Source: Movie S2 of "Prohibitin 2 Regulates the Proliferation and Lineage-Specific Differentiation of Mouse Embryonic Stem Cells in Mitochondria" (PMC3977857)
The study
PHB2 is a protein found mainly in mitochondria. The authors raise or lower its level in mouse embryonic stem (ES) cells and examine the cells' growth, survival, differentiation and mitochondria.

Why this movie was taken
It is one of four live confocal time-lapses of mitochondria. The cells are EBRTcH3 mouse ES cells carrying an extra PHB2 gene that is expressed only when tetracycline (Tc) is absent. Here they were cultured with Tc for 4 days, so the extra gene is off; this is the control for Movie S1 (same line without Tc, gene on). Movies S3 and S4 concern PHB2 knockdown. Red marks mitochondria; the dye is not named for the movies, but is probably MitoTracker, used elsewhere in the paper. Single panel, 60 frames, about 5 s apart (calculated from the printed clock), from 0 to 4 min 55 s. Scale bar 5 µm.

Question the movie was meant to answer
What do the mitochondria of these ES cells look like, and how, if at all, do their shape, size, connections and position change over about 5 min when the extra PHB2 gene is off?

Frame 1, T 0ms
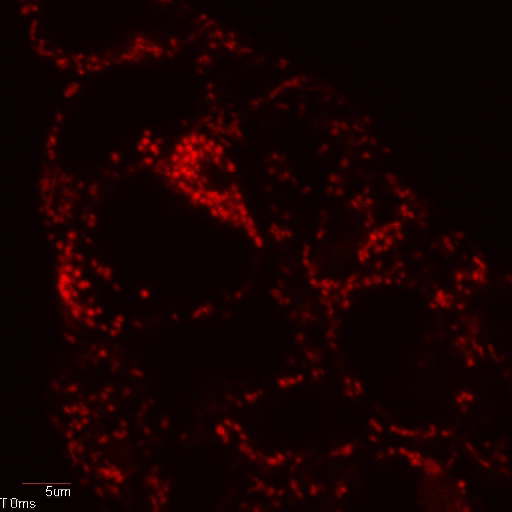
These mouse ES cells sit packed at the edge of a colony, each with a large nucleus that leaves only a thin rim of cytoplasm for its mitochondria. The nuclei are probably the broad unlabelled ovals that the mitochondria border. Mitochondria continually fuse, divide and travel, mostly along microtubules in mammalian cells. PHB2 forms ring complexes with PHB1 in the inner membrane, and work in other cells shows that these stabilise the long forms of OPA1 needed for inner-membrane fusion and cristae. With Tc present the transgene is silent but the cells' own PHB2 remains, so this movie sets the baseline against which extra PHB2 is judged.

At this moment the mitochondrial population is mostly short: dots and stubby rods roughly 0.5–1 µm across, with a few chains or filaments several micrometres long following the nuclear borders. Such fragments are typical of pluripotent cells, though a thin optical section also cuts tubules into dots, and touching neighbours can pass for one filament. The organelles crowd into a dense wedge between nuclei, probably where cytoplasm is deepest or near a centrosome, and scatter elsewhere. Discrete, well-labelled mitochondria suggest they hold membrane potential if the dye is MitoTracker. Fusion, fission and transport cannot be judged from one frame.

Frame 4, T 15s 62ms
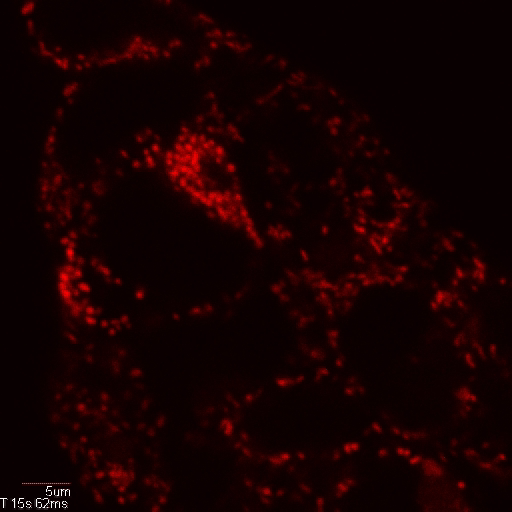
The mitochondria are moving, but unevenly from place to place. The dense wedge between nuclei keeps its outline, its small unlabelled pocket and most of its individual dots for 15 s, whereas in the cytoplasm between the wedge and the colony edge neighbouring mitochondria rearrange within 5 s steps. Crowding and tethering probably hold the packed organelles, while those in looser cytoplasm can jiggle or make short motor-driven runs along microtubules. No sustained directed run is clear here.

Connections look short-lived too. A curved chain bordering the unlabelled area below and beyond the wedge's tip loses its continuity in the first 5 s, leaving a short rod that stays separate. This fits Drp1-driven fission, but touching organelles drifting apart, or the middle leaving the optical section, would look the same. Near the colony edge, a cluster opens into a loose arc, while a straight filament several micrometres long persists but looks shorter by the end. The population remains mainly dots and short rods, with no overall shift toward fusion or fragmentation.

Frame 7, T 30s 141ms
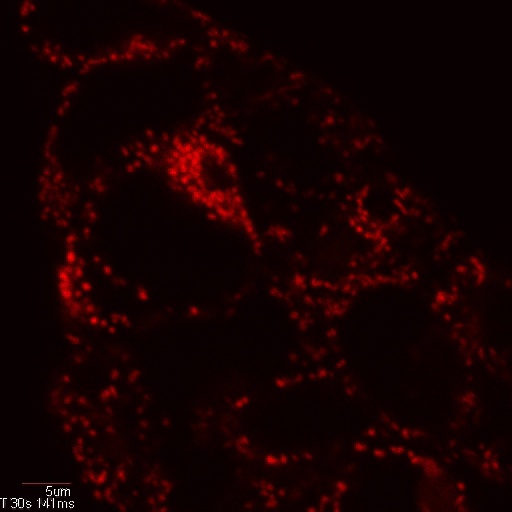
The mitochondria keep jostling and changing contacts locally, while the cells hold the same overall arrangement. Below the large nucleus beside the dense wedge, a rod and its neighbouring dot draw together over about 10 s into one elongated body, which is a single compact spot by 30 s. Fusion followed by rounding is possible, but so is one partner leaving the section or a rod turning end-on, and without a sign of shared contents I would not call it fusion.

Movement in depth clearly matters here. A bright curved mitochondrion at the border of the lower nucleus dims over 10–15 s and is lost as a distinct body, and the straight filament near the colony edge is now faint. That weakens my earlier reading of the filament as shortening, since it may be tilting out of the section.

Along the border of the nucleus nearer the colony edge, mitochondria line up more clearly in a row about 10 µm long, perhaps along microtubules. The wedge persists, and fragments still dominate.

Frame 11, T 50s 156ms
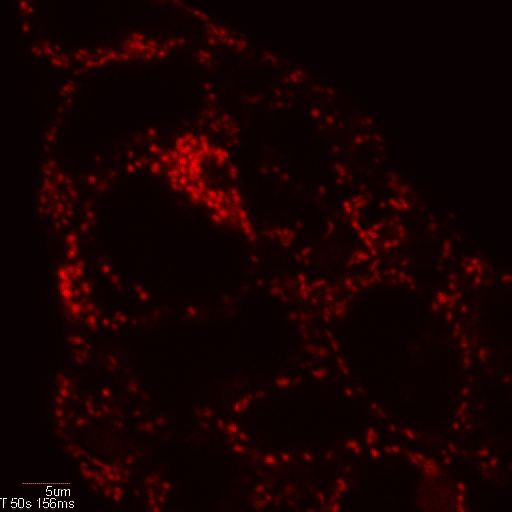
The mitochondria are joining and leaving alignments within tens of seconds, so much of the apparent network is transient. The row along the nucleus nearer the colony edge stays nearly continuous until about 40 s, then bends and breaks into short rods and dots by 50 s. That favours separate organelles lined up end to end over one long fused tubule, although fission or tilting out of the section could also break it.

Close by, a crooked cluster straightens between 40 and 50 s into an oblique filament 4–5 µm long, while a branch linking it toward the colony edge at 40 s comes apart. Other mitochondria form a file between the two lower nuclei. Such straightening and filing probably reflect pulling along microtubules or confinement in thin cytoplasm; fusion is not shown.

The wedge again holds its outline and pocket, so remodelling remains local, and short forms still predominate without added PHB2.

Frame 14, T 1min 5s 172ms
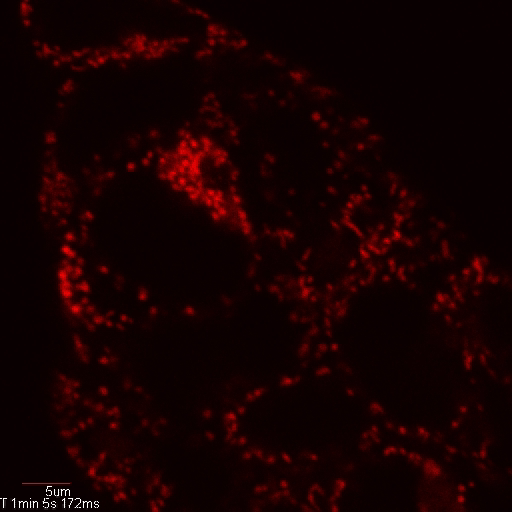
The mitochondria are regrouping within seconds, while many individual organelles keep their size. Between the nucleus nearer the colony edge and that edge, the oblique filament breaks into a crooked cluster by 55 s. By 60 s mitochondria there form a hook-shaped chain roughly 8 µm long, and by 65 s its straight limb has lost contact with the organelles below, while others form a second, branching chain toward the edge. True fusion and fission could contribute, but such quick, repeated changes fit separate mitochondria touching and parting, probably as microtubule motors and cytoplasmic jostling move them. In contrast, a solitary rod about 2 µm long nearby keeps its length and roughly its orientation throughout.

The file between the two lower nuclei breaks into dots, and the row on that nucleus's edge-facing side thins abruptly after 60 s, probably because several mitochondria leave the optical section. The wedge persists, with no overall shift toward longer or shorter forms.

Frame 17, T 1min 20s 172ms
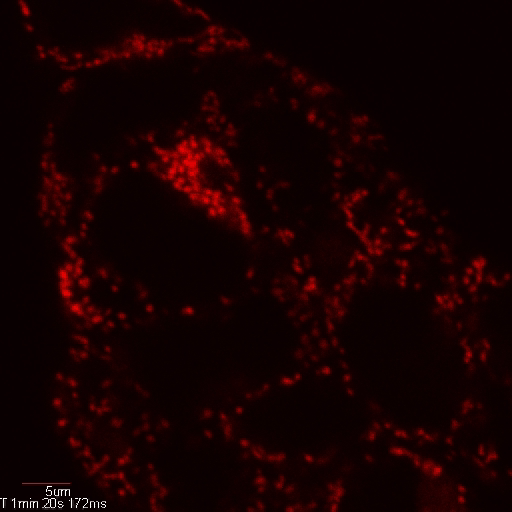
Mitochondria between the upper nucleus and the colony edge now hold one alignment longer than most seen so far. The straight limb, about 2.5 µm long at 65 s, touches the organelles below it again by 70 s. It then lengthens into a bent filament of about 6 µm, with a short side projection by 80 s. Because the limb itself survives throughout, it may be a genuine tubule, whereas the added length could come from fusion, from neighbours docking end to end along the same microtubule, or from more of the tubule entering the section.

Nearby, the branching chain toward the edge comes apart into short rods and dots by 80 s, so joining and separation happen side by side within a few micrometres. A few faint mitochondria between the wedge and this region appear, shift and fade, probably by moving in depth. The wedge keeps its pocket, and the population as a whole remains short, with no net elongation.

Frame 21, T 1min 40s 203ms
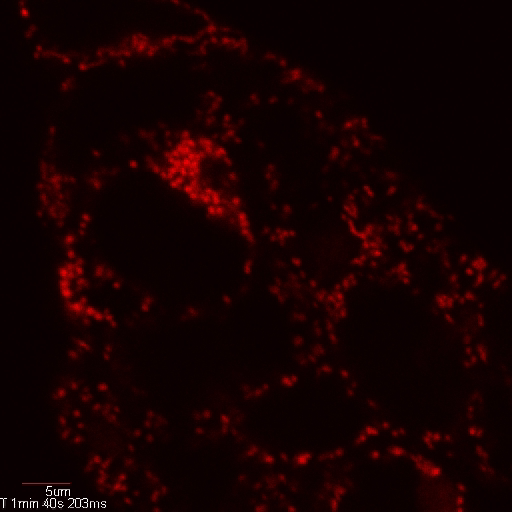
The bent filament between the upper nucleus and the colony edge behaves like a short, flexible mitochondrion that changes contacts, not a growing network. Its lower part breaks away from the cluster below by 90 s, leaving a curved segment of roughly 3–4 µm. At 95 s this segment appears continuous with a line of mitochondria reaching toward the colony edge, but that contact is lost by 100 s, when the segment again runs into the cluster below. The surviving core strengthens the case for a real tubule. The reversible additions favour docking or overlap over stable fusion, although brief fusion followed by fission, or movement in depth, remains possible.

Along the upper nucleus's border, a few separate dots become visible by 90 s and stay through 100 s, while the bright spot below the large nucleus beside the wedge dims, probably as organelles enter or leave the optical section. The wedge keeps its pocket, and short forms still dominate.

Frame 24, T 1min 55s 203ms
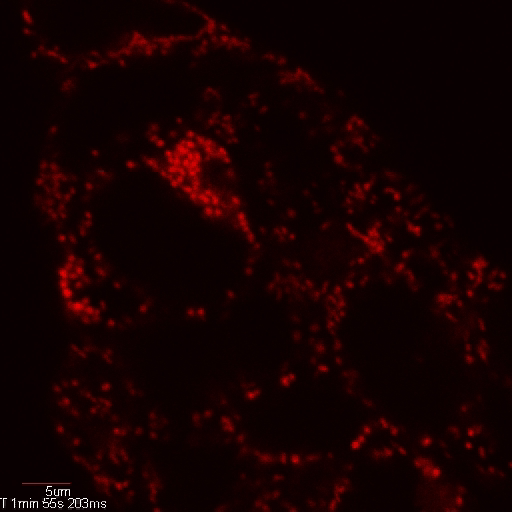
The persistent filament between the upper nucleus and the colony edge now behaves more like one flexible tubule. Its free part, about 2.5 µm long, stays attached to the neighbouring cluster while changing from curved to nearly straight by 115 s. Pulling along a microtubule, or tension from the cluster, could straighten it without fusion. The join has outlasted several earlier contacts, but still does not prove that the membranes are continuous.

Around it, contacts keep turning over. The arm of mitochondria linking the cluster to the nuclear border below thins into separate dots by 115 s, while two organelles just beyond the filament's free end line up at 110 s and are dispersed 5 s later.

Below the large nucleus beside the wedge, a blurred body resolves into two dots by 110 s. Fission could do this, but neighbours separating or entering focus fits equally well. The wedge holds its position, and short forms still dominate.

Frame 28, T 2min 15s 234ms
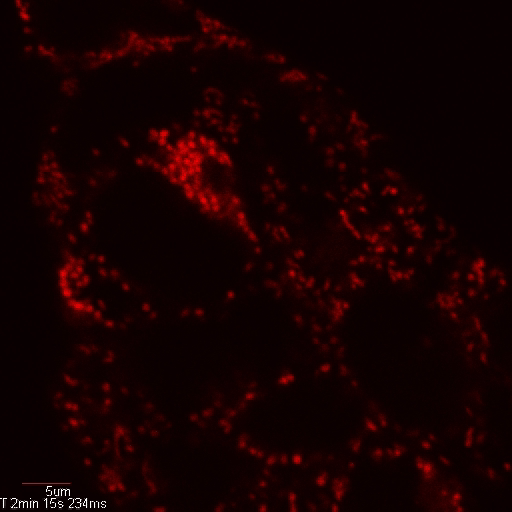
The persistent filament between the upper nucleus and the colony edge has come free of its neighbours while staying whole. It remains joined to the cluster through 125 s, bending and swinging about that contact. It looks nearly straight at 130 s, and by 135 s it is a separate rod about 3 µm long with a visible gap at its lower end. Its survival makes a single tubule more likely, and its clean release suggests the join was docking or overlap, although Drp1-driven fission at the contact would look the same. The cluster loosens too: the loop it forms at 120–125 s opens into scattered dots and short rods by 135 s, so tension on the group may have eased.

Below the large nucleus beside the wedge, the paired dots drift slightly farther apart and one dims, behaving as independent organelles. The wedge and the file at its tip hold their places. Contacts turn over faster than mitochondrial shape, and short forms still predominate.

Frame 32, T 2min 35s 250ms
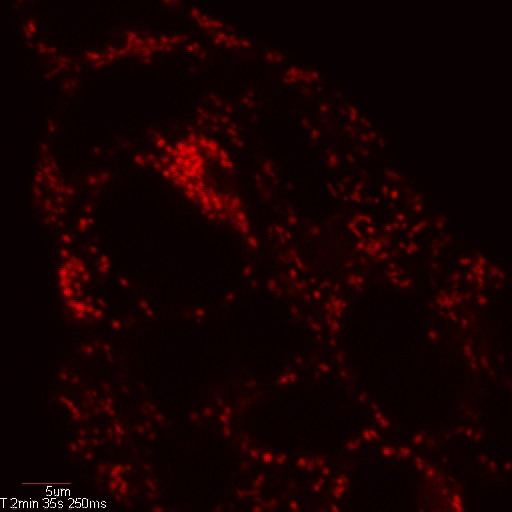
The mitochondrion followed between the upper nucleus and the colony edge now shows how flexible it is, folding from a straight rod into a hook within 20 s. It is kinked at 140 s, with another organelle touching its side, and a beaded arc at 145 s. By 150 s it is a smooth curve meeting the cluster below, and by 155 s an open hook about 2 µm across, with a contour of perhaps 4–5 µm. If this is still the same organelle, its release was temporary. Compression between its ends, perhaps from motors or moving neighbours, could buckle a tubule this way. The extra length may be a docked or fused neighbour, or a part that has tilted into the section; the beaded stage makes its identity less certain.

Elsewhere, a short curved rod about 2.5 µm long becomes distinct by 150 s among the dots at the colony's opposite side, by alignment, fusion or entry into focus. The wedge and its pocket persist, and short forms still predominate.

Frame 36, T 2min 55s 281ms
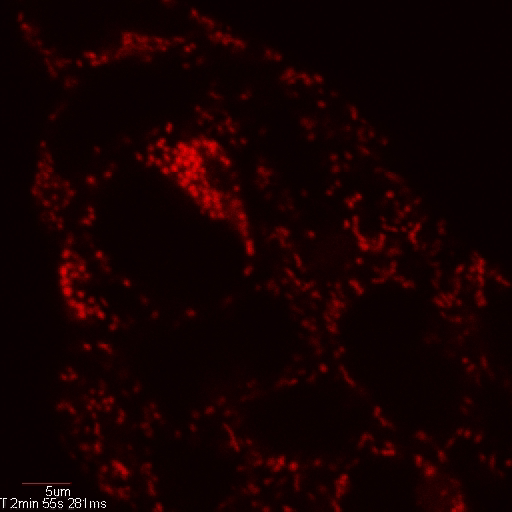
The mitochondria between the upper nucleus and the colony edge unfold and regroup again. At 160 s the hook is an inverted U whose two beaded arms reach the cluster below, and by 165 s its organelles lie in an oblique, beaded chain with that cluster. At 170 s the chain looks like a smoother curve 5–6 µm long, and by 175 s it is a J or U whose far arm rises from the former cluster. Because the cluster now forms part of this outline, some of the added length is probably recruited neighbours, docked or fused, and I can no longer follow the original tubule with confidence.

Between the two lower nuclei, the file draws into a thin line at 165–170 s, then shows gaps by 175 s, leaving a piece about 3 µm long. This fits end-to-end alignment in narrow cytoplasm, perhaps along microtubules, though fission or tilting could also break it. Nearby, a rod of similar length appears by 170 s where dots had been and is still there at 175 s. The wedge keeps its pocket, and short forms still dominate.

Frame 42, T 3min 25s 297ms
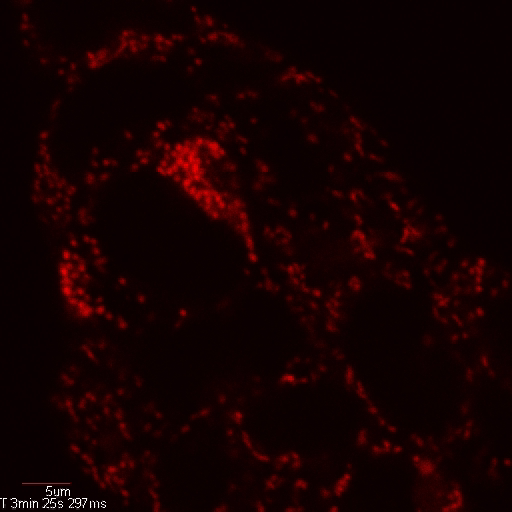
Mitochondria that had spread into a J between the upper nucleus and the colony edge gather back into a compact group, so that elongation was temporary. An L with a straight limb about 3 µm long is clear at 180 s; by 185 s the limb's free end has faded while the rest stays as bright. By 190 s an oblique filament nearly 4 µm long ends in a tighter cluster, and from 195 s the long limb is no longer distinct, leaving clumped dots and short rods. Separate organelles collapsing together, perhaps as motor pulling eases, would explain this, but the limb could also have folded, divided or tilted out of the section.

The file between the two lower nuclei does the opposite, its gaps narrowing into a beaded row roughly 8 µm long at 205 s. Visible beads favour organelles re-aligning in narrow cytoplasm, probably along microtubules. Along the lower border of the lowest nucleus, strands and dots give way by 195 s to a smooth curved line about 4 µm long, still there at 205 s. Its even signal makes a single tubule more plausible than in the file, though it may have entered the section rather than grown.

The wedge keeps its outline and pocket, and short forms still predominate.

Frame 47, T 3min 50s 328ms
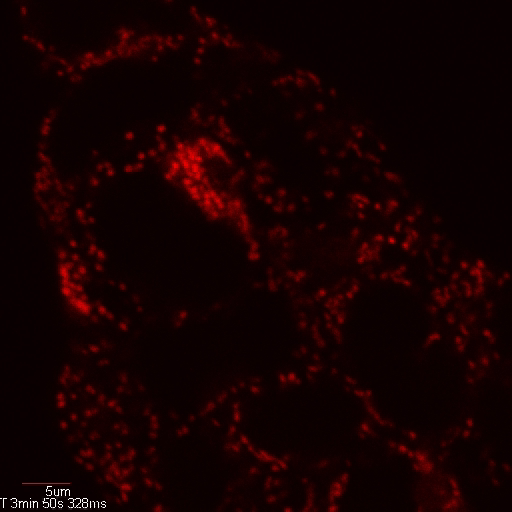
Mitochondria between the upper nucleus and the colony edge rearrange unevenly: one group loosens and regathers while its neighbour breaks up. A cluster about 2 µm across is compact at 210–215 s and opens into a few separate dots at 220 s. It is a clump again at 225–230 s, with a short beaded arm toward the edge. A curved chain nearer the edge, clear at 210–215 s, becomes dots and stubby rods by 230 s. Separate organelles losing and regaining contact, as probably happened with the earlier J, explains this most simply; fission could add to it, and rods tilting end-on would also look like dots.

On the edge-facing border of the nucleus below, a faint spot brightens by 215 s and is a bent rod nearly 2 µm long at 230 s. It stays in place, so it more likely rose or rotated into the section than grew by fusion.

Elongated forms persist elsewhere. The smooth line on the lower border of the lowest nucleus holds, reaching about 5 µm, and the file between the two lower nuclei stays curved along their border despite gaps. The wedge and its pocket hold, and short forms still predominate.

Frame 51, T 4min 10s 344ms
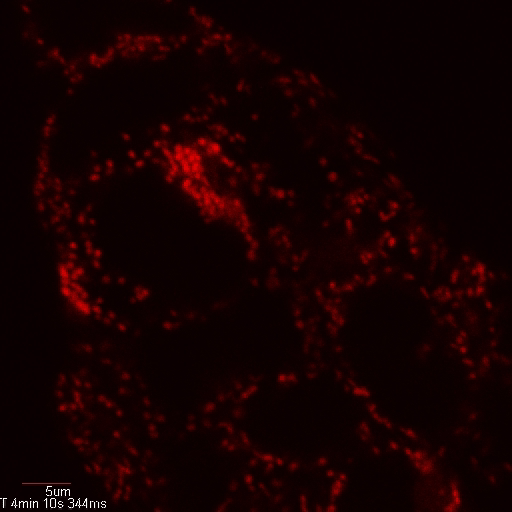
The mitochondria flanking the dense wedge line up and separate again, which shows that the wedge's margin is more mobile than its core. On its side toward the upper nucleus, scattered organelles form an oblique chain about 3 µm long at 240–245 s, then fall back to a short body and dots by 250 s. The arm bordering the pocket also becomes more beaded, and a few organelles appear just outside it, perhaps spreading outward or rising into the section. The core and pocket hold, as expected if crowding or tethering restrains the packed organelles.

The bent rod on the lower nucleus's edge-facing border thins at 240 s and is only a blur by 250 s, strengthening the reading that it moved in depth. Conversely, a small group appears within 5 s at the lower border of the nucleus beside the wedge, too abruptly for growth.

The file between the two lower nuclei is now at its most continuous, unbroken for nearly 6 µm at 240–245 s, but a gap divides it by 250 s. The smooth line on the lowest nucleus's border outlasts this and remains about 5 µm long. Short forms still predominate.

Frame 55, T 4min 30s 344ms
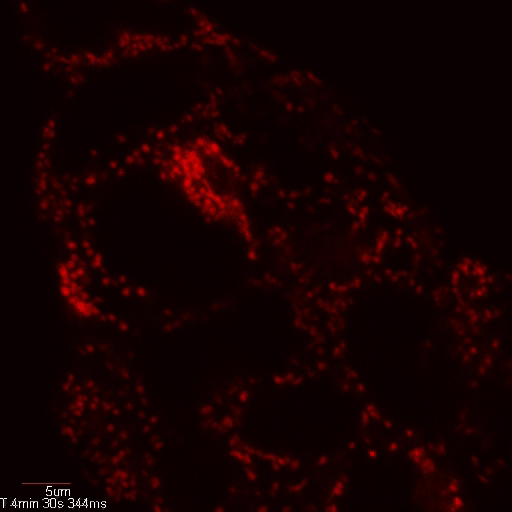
The mitochondria keep exchanging contacts, and most alignments prove temporary. The file between the two lower nuclei, still in two long stretches at 250 s, has broken into spaced dots and short rods by 270 s, which supports organelles lined up in narrow cytoplasm over one fused tubule; fission or movement in depth could add to the gaps. By contrast, the smooth line on the lower border of the lowest nucleus stays recognisable at about 3–5 µm throughout, as a genuine tubule might. Below it, a smooth rod just over 2 µm long swings from steep to nearly parallel with that border between 255 and 265 s, keeping its length.

Between the upper nucleus and the colony edge, a small loop of organelles at 255 s becomes a forked group by 265 s, then an oblique rod nearly 3 µm long at 270 s. Such quick regrouping fits docking and folding better than growth, although fusion remains possible. Beside the neighbouring nucleus, mitochondria at the edge hold an arc throughout, and by 270 s it looks more like a ring about 4 µm across, with one smooth side that may be a curved tubule.

The wedge and its pocket persist, and short forms still predominate.

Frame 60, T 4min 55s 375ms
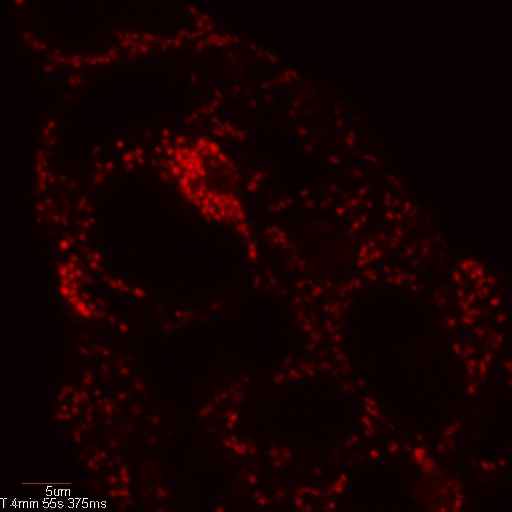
The mitochondria end the recording as they began: mostly short, separate organelles that keep exchanging contacts. Between the upper nucleus and the colony edge, the oblique rod gives way to a beaded arc by 275 s. Just beyond it, short rods form a branched, star-like group at 275–280 s, and by 295 s both are mainly dots and stubby rods. Along the lower border of the lowest nucleus, the smooth line that had lasted since about 195 s finally breaks. It is still about 5 µm long at 275–280 s, parts from a clump at one end at 285 s, leaving a piece of 3–4 µm, and by 295 s two clumps remain. Its persistence favours a genuine tubule, so fission is possible, as are tilting out of the section and separation of aligned neighbours.

The ring beside the neighbouring nucleus becomes a looser cluster, so it was probably a passing arrangement. The wedge core holds, although its arm bordering the pocket dims, probably as organelles shift in depth.

Over five minutes, with the transgene off, position and contacts change locally without clear net elongation or fragmentation. Any balance of fusion and fission remains unmeasured, and the effect of extra PHB2 must come from comparison with Movie S1.

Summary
Mitochondria in these ES cells occupy narrow cytoplasm around large, presumed nuclei. They stay mostly short while changing position and contacts within seconds. With tetracycline present, the PHB2 transgene is off, but the cells' own PHB2 should still support the inner membrane, as known from other cells (PMC3493444).

At 0 s, dots and stubby rods predominate, with a few longer chains or filaments. A dense wedge between nuclei keeps its outline and dim pocket to 4 min 55 s, probably through crowding or tethering, although its margin rearranges. In looser cytoplasm, chains form and break. A row along one nucleus breaks up by 50 s. A file between the two lower nuclei is a beaded row about 8 µm long at 205 s, is most continuous at 240–245 s, and separates by 270 s. One filament bends, straightens and comes free as a rod about 3 µm long between 65 and 135 s, and is lost to tracking by 175 s. A smooth line about 3–6 µm long on the lowest nucleus's border lasts from about 195 to 280 s, then breaks. Microtubule motors and cytoplasmic jostling probably drive these changes. By 4 min 55 s short forms still predominate.

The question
The movie answers the question largely for shape and position. Outside the densest groups, labelled objects have a median length of about 1.0 µm at both start and end, and those over 3 µm stay rare (about 6% at first, 4% in the last 50 s). That small fall is close to frame-to-frame variation, and the brightest signal fades by about 13%, so it is not clear fragmentation. Position and contacts change locally within 5–20 s, while the wedge remains in place (0, 65, 135, 205 and 295 s). Individual mitochondria can bend or straighten, best seen from 65 to 135 s.

True connections remain unresolved: one thin section with a single label cannot separate fusion from docking, or fission from separation or movement in depth. In Movie S1, with the extra gene on, objects are also mostly short (median about 1.0 µm) and about 3% exceed 3 µm. With one field each, that difference cannot be assigned to PHB2.

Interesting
1. The wedge borders a dim pocket throughout. Its signal is a fifth of the wedge's but about twice the nuclear level, and its wall opens at times, as at 195 and 240 s. Mitochondria may gather around a centrosome or Golgi, or partly surround a vacuole. I am confident that the pocket persists, but not of its identity. Labelling pericentrin, GM130 and membranes, then depolymerising microtubules with nocodazole, would test this.

2. Mitochondria in the wedge keep their places far better than those in looser cytoplasm: about 88% of spots have a match within 0.25 µm 5 s later, against 40% between the upper nucleus and the colony edge. Sparse dots around the large nucleus are intermediate, about 60%. Crowding or tethering could restrain the wedge, but neighbouring cells may also differ in motility. Close packing makes chance matches commoner, though not enough to explain the gap. Fast three-dimensional tracking with cell outlines, with and without nocodazole or actin disruption, would separate these.

3. A hazy labelled patch beside the lowest nucleus persists from 0 s to 4 min 55 s at nearly constant strength, about three times the nuclear level, unlike the discrete mitochondria around it. It could be mitochondria outside the focal plane, or dye released in a depolarised or dying cell. I am sure it persists, but unsure why. A z-stack with TMRM, a matrix-targeted fluorescent protein and a viability dye would distinguish these.

